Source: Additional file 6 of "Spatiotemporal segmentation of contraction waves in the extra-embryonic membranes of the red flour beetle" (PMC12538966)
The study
The authors film late embryonic development of the red flour beetle Tribolium castaneum by light-sheet microscopy and build software that measures tissue movement and picks out regions with a chosen back-and-forth pattern. They apply it to the extra-embryonic membranes, the amnion and serosa; the serosa is an outer cell layer enveloping embryo and yolk.

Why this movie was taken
It shows the analysis on whole 3D volumes. Nuclei are labelled (dark on a pale background), probably by mRuby2-tagged anti-histone nanobodies in an otherwise untreated embryo (dataset DS0001, four views fused). Arrows are not explained in the caption; they are presumably displacement vectors from 3D particle image velocimetry, restricted to a mask of the embryo surface. Red marks places the software classed as the ventral phase of the pattern, blue the dorsal phase. The upright grey plane is unexplained. The caption says the camera rotates around the anteroposterior axis, so some apparent motion may be the view. Single panel; no clock, scale bar or axis labels in the frames supplied. The recording interval was 3 min.

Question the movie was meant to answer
Where on the embryo surface, and when, does the tissue move, and in which directions?

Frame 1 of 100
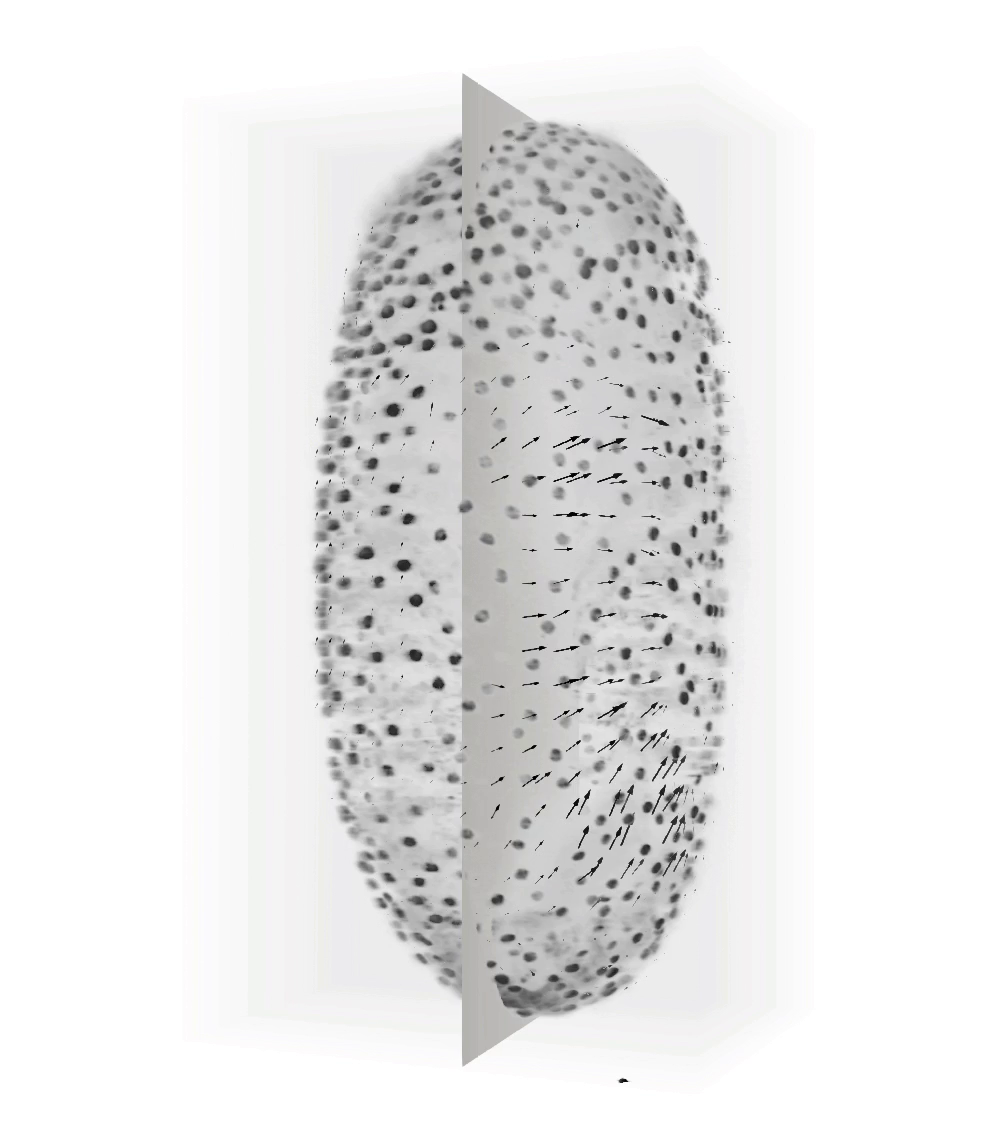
The serosa is an epithelium one cell thick that envelops the embryo and yolk; beneath it lies the amnion, which covers the embryo ventrally. In other work on Tribolium, serosal cells are large, flat and polyploid, and they protect the egg until late development. The two membranes then join, rupture and are drawn back dorsally as the serosa contracts, uncovering the embryo before its back closes. Because the cells adhere as a sheet, force generated in one region, or by the embryo pushing from beneath, can displace cells far away. The experiment asks whether the surface moves back and forth, and where the ventral and dorsal phases occur.

At the start the envelope appears intact: well-separated nuclei, probably mostly serosal, cover the visible surface from pole to pole, more widely spaced along the trunk than near the poles, with no rupture edge or gathered mass of cells. The tissue is already moving, but unevenly. Along one flank, neighbouring vectors agree, running around the circumference at mid-trunk and turning obliquely along the long axis nearer one pole, while the other visible flank barely moves. That coherence suggests a sheet being pulled or carried together rather than cells migrating singly. No region is yet classed as either phase, and the driving force cannot be identified here.

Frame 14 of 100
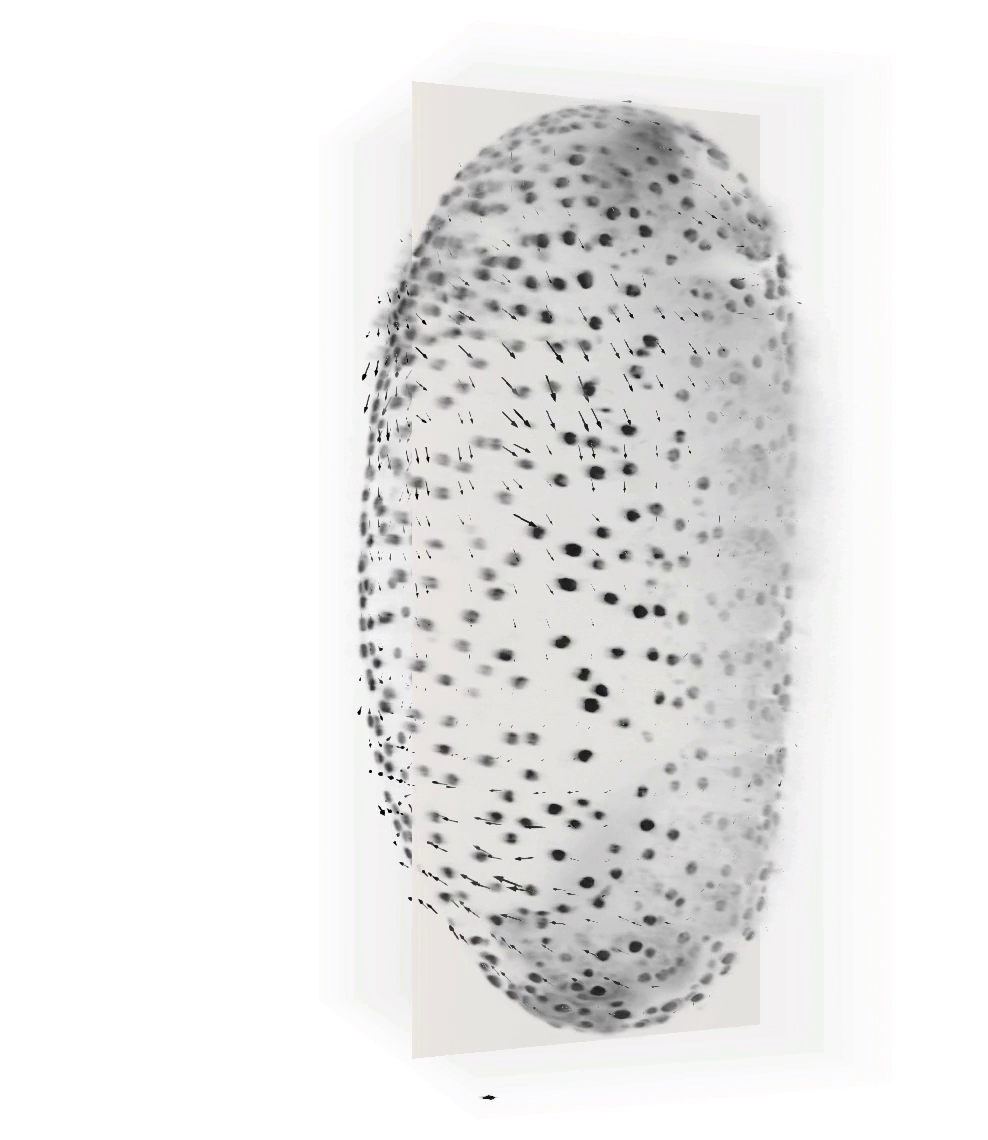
The membrane sheet is shuttling back and forth rather than flowing steadily, so the coherent movement at the start was a brief excursion. Mid-trunk motion reversed soon after, weakened, and later swung one way, back, and forward again. The last reversals occurred with little camera turn, so the changing view does not explain them.

Now nuclei on the flank nearer one pole move obliquely toward mid-trunk, while those nearer the opposite pole shift around the circumference the other way, with a quieter zone between. These opposing directions are hard to explain by simple drift of the whole egg, and suggest local deformation of a connected sheet. Nuclear spacing stays similar and no rupture edge appears, so the shifts probably largely cancel.

The cause could be embryonic movements from beneath or contractions within the membranes; nuclei alone cannot separate these. With 3-min sampling, faster cycles could be missed. No region is yet classed as either phase.

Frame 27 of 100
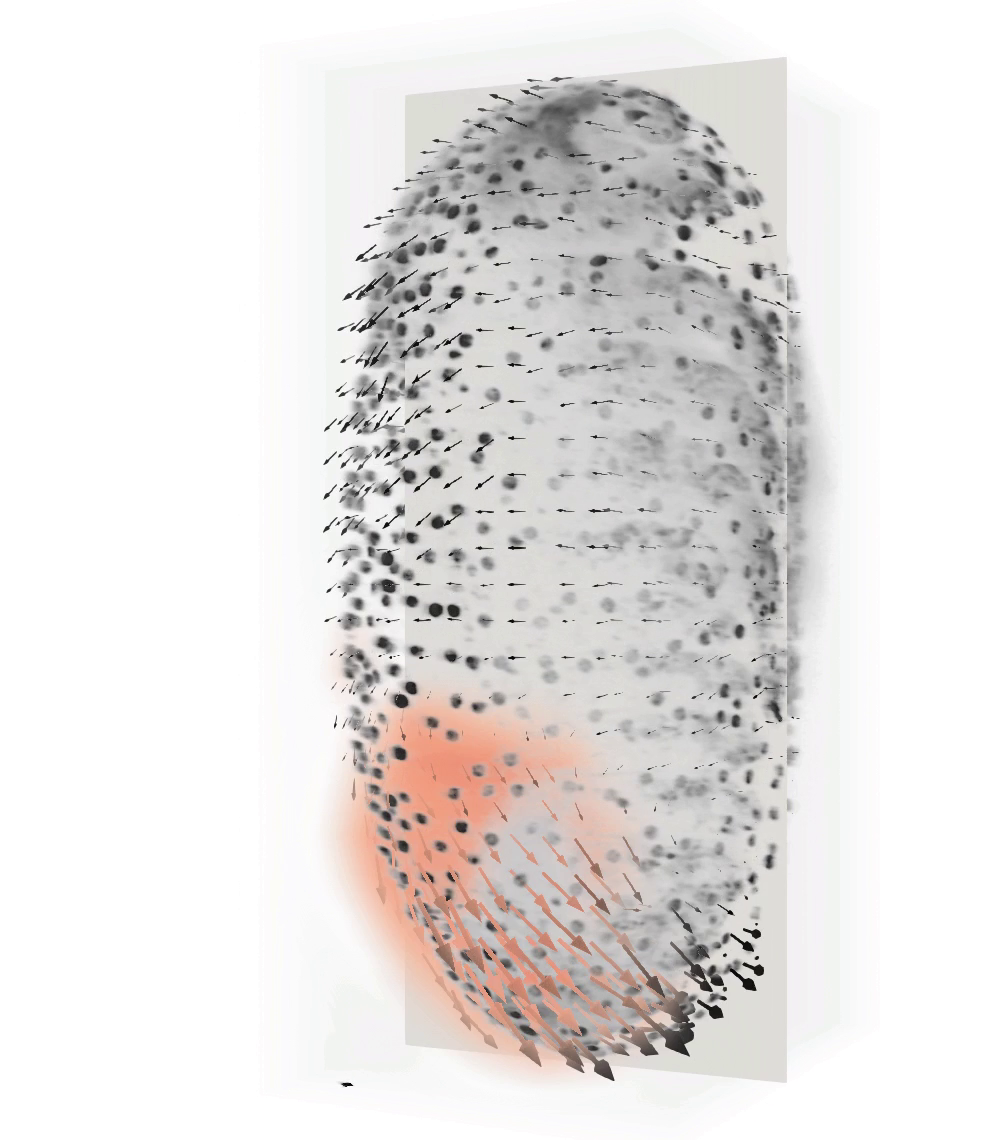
The membranes pass from small shifts through near rest into a strong, localized stroke. At first the whole visible flank slides toward the back in one step, by only about 2 µm, obliquely toward mid-trunk near the yolk-rich posterior; weaker shifts then alternate and die down. At the end of this interval the region near one pole surges obliquely, by about 5 µm, from the yolk-rich flank toward the side where the segmented body shows through. The software now marks part of this region as the first ventral phase. The first slide carried this region the opposite way, supporting back-and-forth movement.

Meanwhile the trunk surface moves more weakly in the other direction around the egg, with a slow zone between. A rigid tilt pivoting at that zone would displace the distant pole most, yet the nearer cap moves fastest, so the sheet is probably being sheared or twisted. The near-simultaneous onset suggests mechanical coupling through the membranes, fluid or embryo. A jerk of the body beneath could drive this, as could a membrane contraction; nuclei alone cannot decide. No rupture edge is visible, so this is not evidence of withdrawal.

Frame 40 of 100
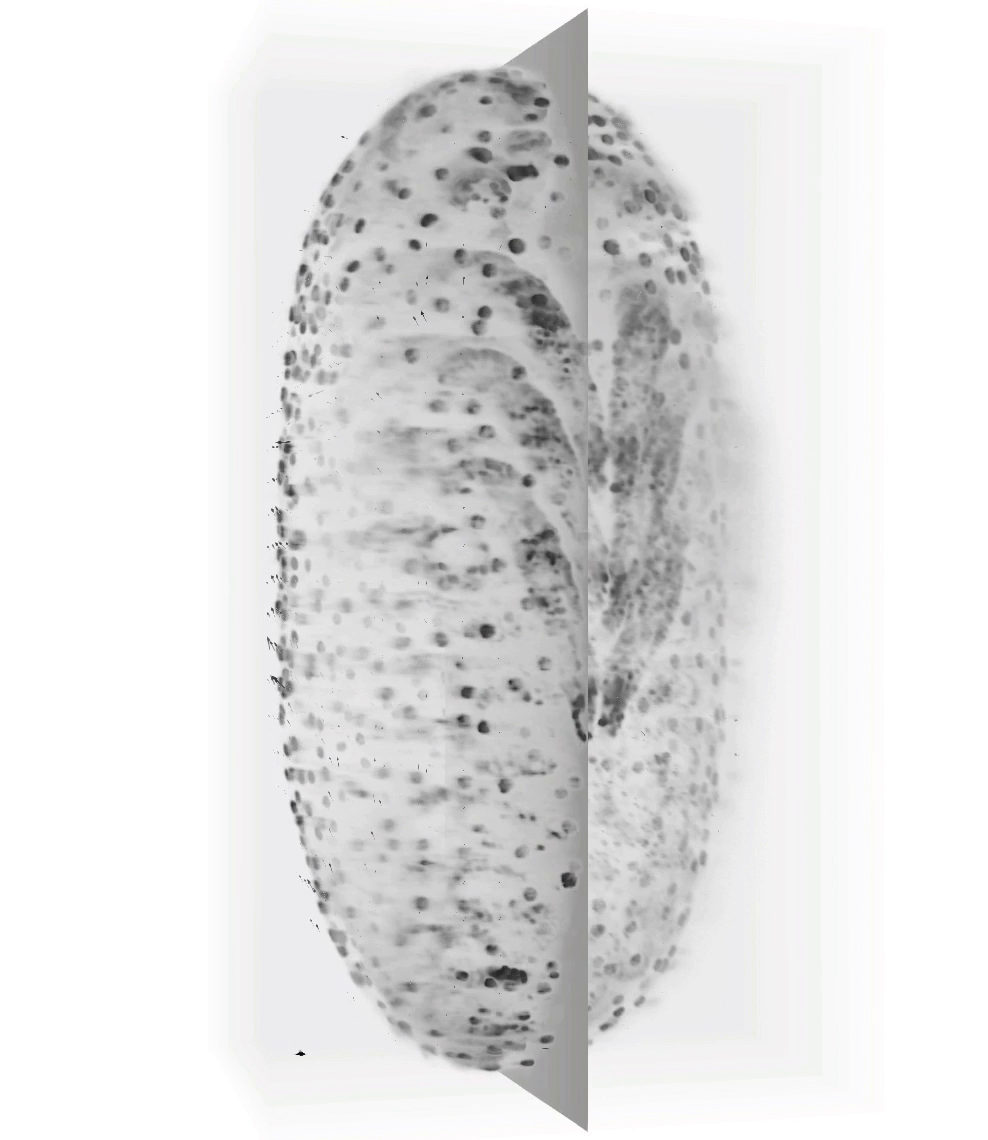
The posterior membranes finish their fast stroke and swing back, but the return is slower and weaker. For one more step the stroke continues, turning more tailward and drawing the mid-trunk surface along with it. The turning view shows leg-like appendages folded along the ventral midline, their tips pointing away from the head, so the surging cap is posterior and its stroke ran from dorsal yolk toward the belly. The same dorsolateral patch then switches to the dorsal phase and holds it over several samples, with short vectors turning away from the pole. A quick push followed by slow recoil would fit an embryonic jerk or local contraction relaxing against elastic membranes and yolk, though this is a guess. The patch's later fading is partly its rotation out of view.

Later, the whole visible surface shifts briefly toward the head and dorsal side, reversing a weak ventral drift, then rests. Such uniform motion could be slight whole-egg movement. Serosa-like nuclei still lie spaced over the legs, with no visible rupture edge, so withdrawal has apparently not begun.

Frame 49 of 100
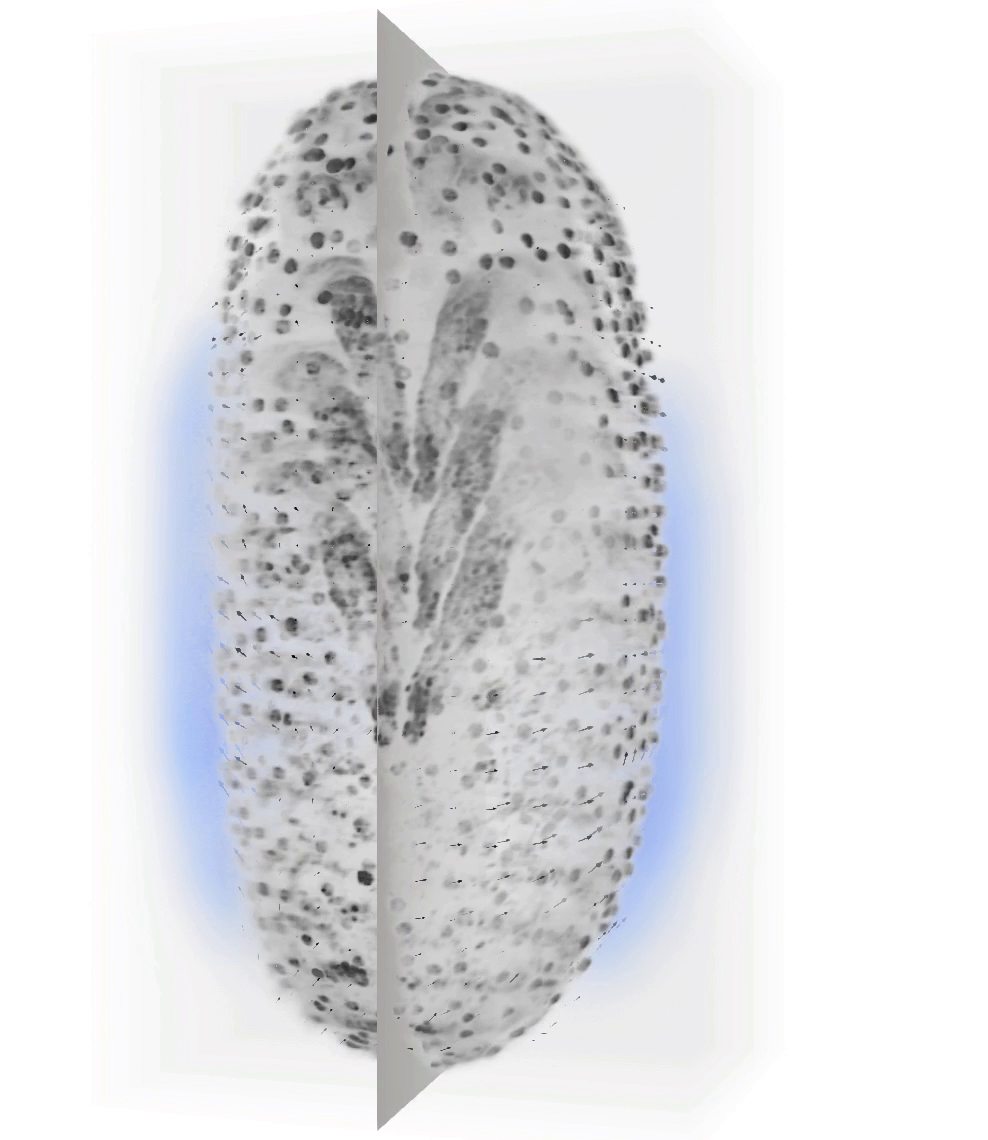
The membranes now move ventrally on both flanks, then relax dorsally, making the back-and-forth pattern a bilateral deformation rather than a one-sided jerk. After near rest, the ventral midline slides obliquely headward as one posterior flank enters the ventral phase. Soon both flanks do, with large vectors converging on the belly from one side along the trunk and from the other mainly toward the posterior, while the head cap shifts toward its pole. Opposing flanks cannot converge through rotation of the whole egg. Over the legs, the trunk surface slides sideways opposite to the posterior, so twisting accompanies the convergence.

The leading flank also switches first to the dorsal phase; the other follows, its anterior part last. Short vectors now point away from the midline on both sides, a slow return lasting several samples. This again suits active shortening followed by elastic recoil, probably, though whether embryo or membranes pull remains open. Serosa-like nuclei keep their spacing over the folded legs, and no rupture is visible.

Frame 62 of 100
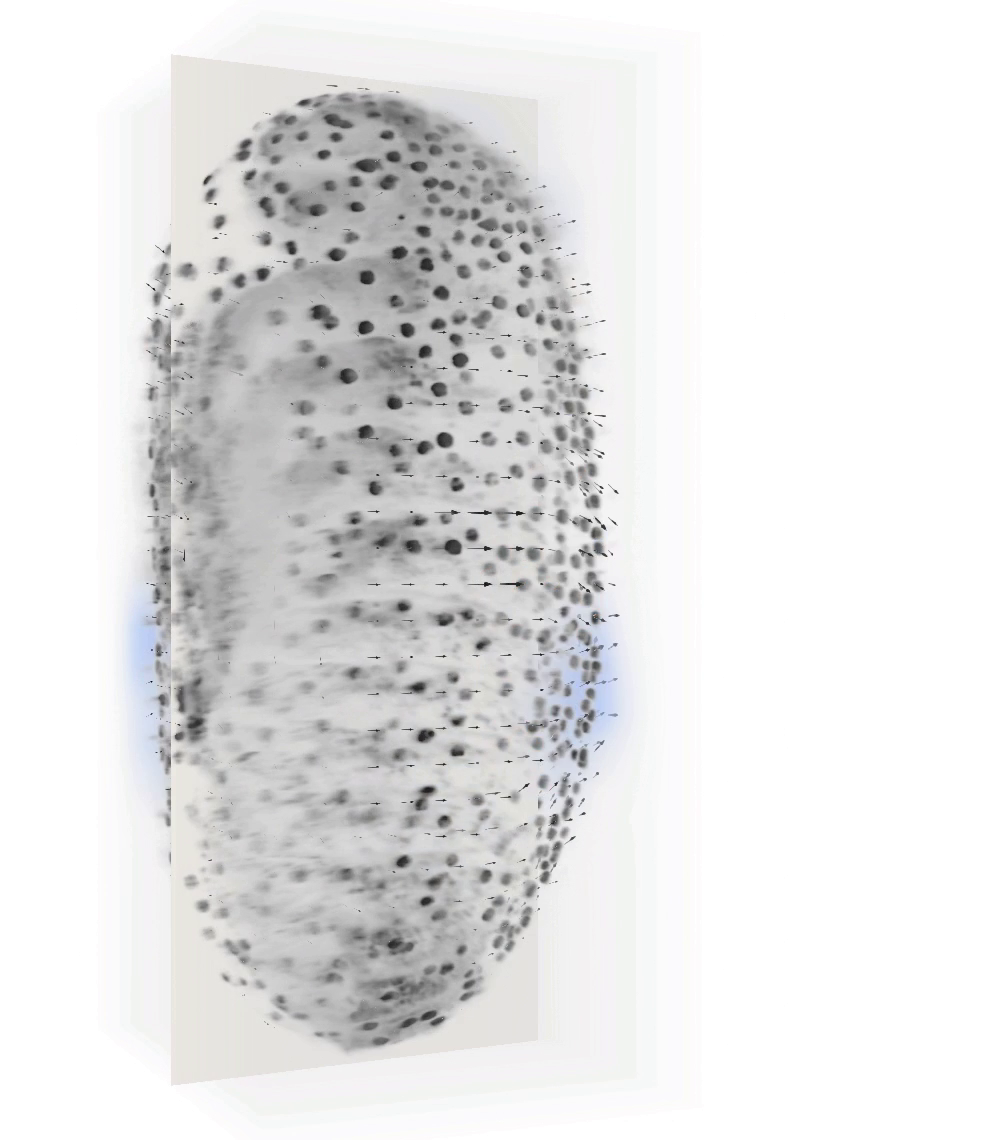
The membranes complete another ventral stroke and enter a slow dorsal return, so this cycle repeats. The earlier return fades, then the mid-trunk of the flank now turning into view moves first toward the belly and tail. Motion soon peaks over the posterior, which is pulled obliquely the same way, while the opposite flank slides tailward and the head cap shifts sideways. The leading flank's anterior part is already classed as dorsal phase while its posterior remains ventral, suggesting force or recoil spreads through the sheet with a delay.

The flank then reverses dorsally and headward and decays over several samples. Now vectors are strongest laterally at mid-trunk and almost absent beside the legs, as if the sheet is stretching back, probably under elastic tension. The shared tailward-then-headward component could include whole-egg movement, but the staggered phases argue against that alone. Serosa-like nuclei remain spaced over the segmented flank, without a visible rupture edge, so these strokes still precede withdrawal.

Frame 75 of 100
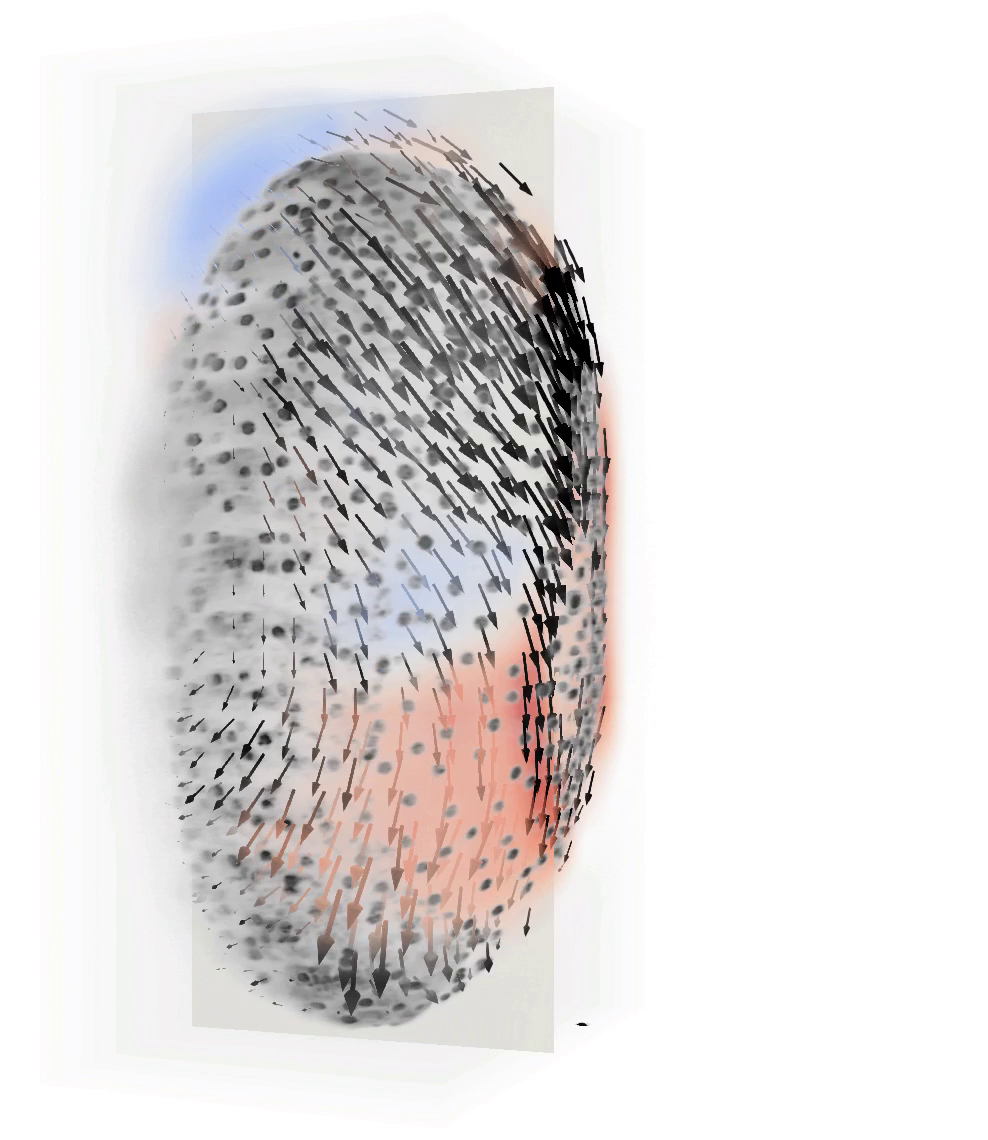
The familiar membrane cycle gives way to something new: the anterior sheet is hauled toward the back and tail, probably a contraction that prepares withdrawal. First the dorsolateral trunk moves ventrally, then the posterior follows obliquely tailward, repeating the earlier order. As the posterior returns dorsally, nuclei across the anterior flank lurch dorsally and tailward by about 10 µm in one step, as far as in any stroke so far, then slow without clearly reversing. A fresh ventral-tailward stroke starts at mid-trunk and reaches the posterior, while the anterior surges dorsally again, leaving a dorsal-phase band between.

The front of the egg contents has also drawn back, by about 14 µm in the first lurch and 24 µm by now, and some vectors there lie outside visible tissue, so those values and the phase labels beside them are unreliable. Well-spaced nuclei still cap the head and, in the companion projections of this embryo, still bridge the gap between mouthparts and thorax. The cover therefore looks closed, and tightening of the membranes onto the head explains the retreat better than an open tear. In other work the amnion opens before the serosa (PMC4786423), so a small hidden tear in the inner layer remains possible.

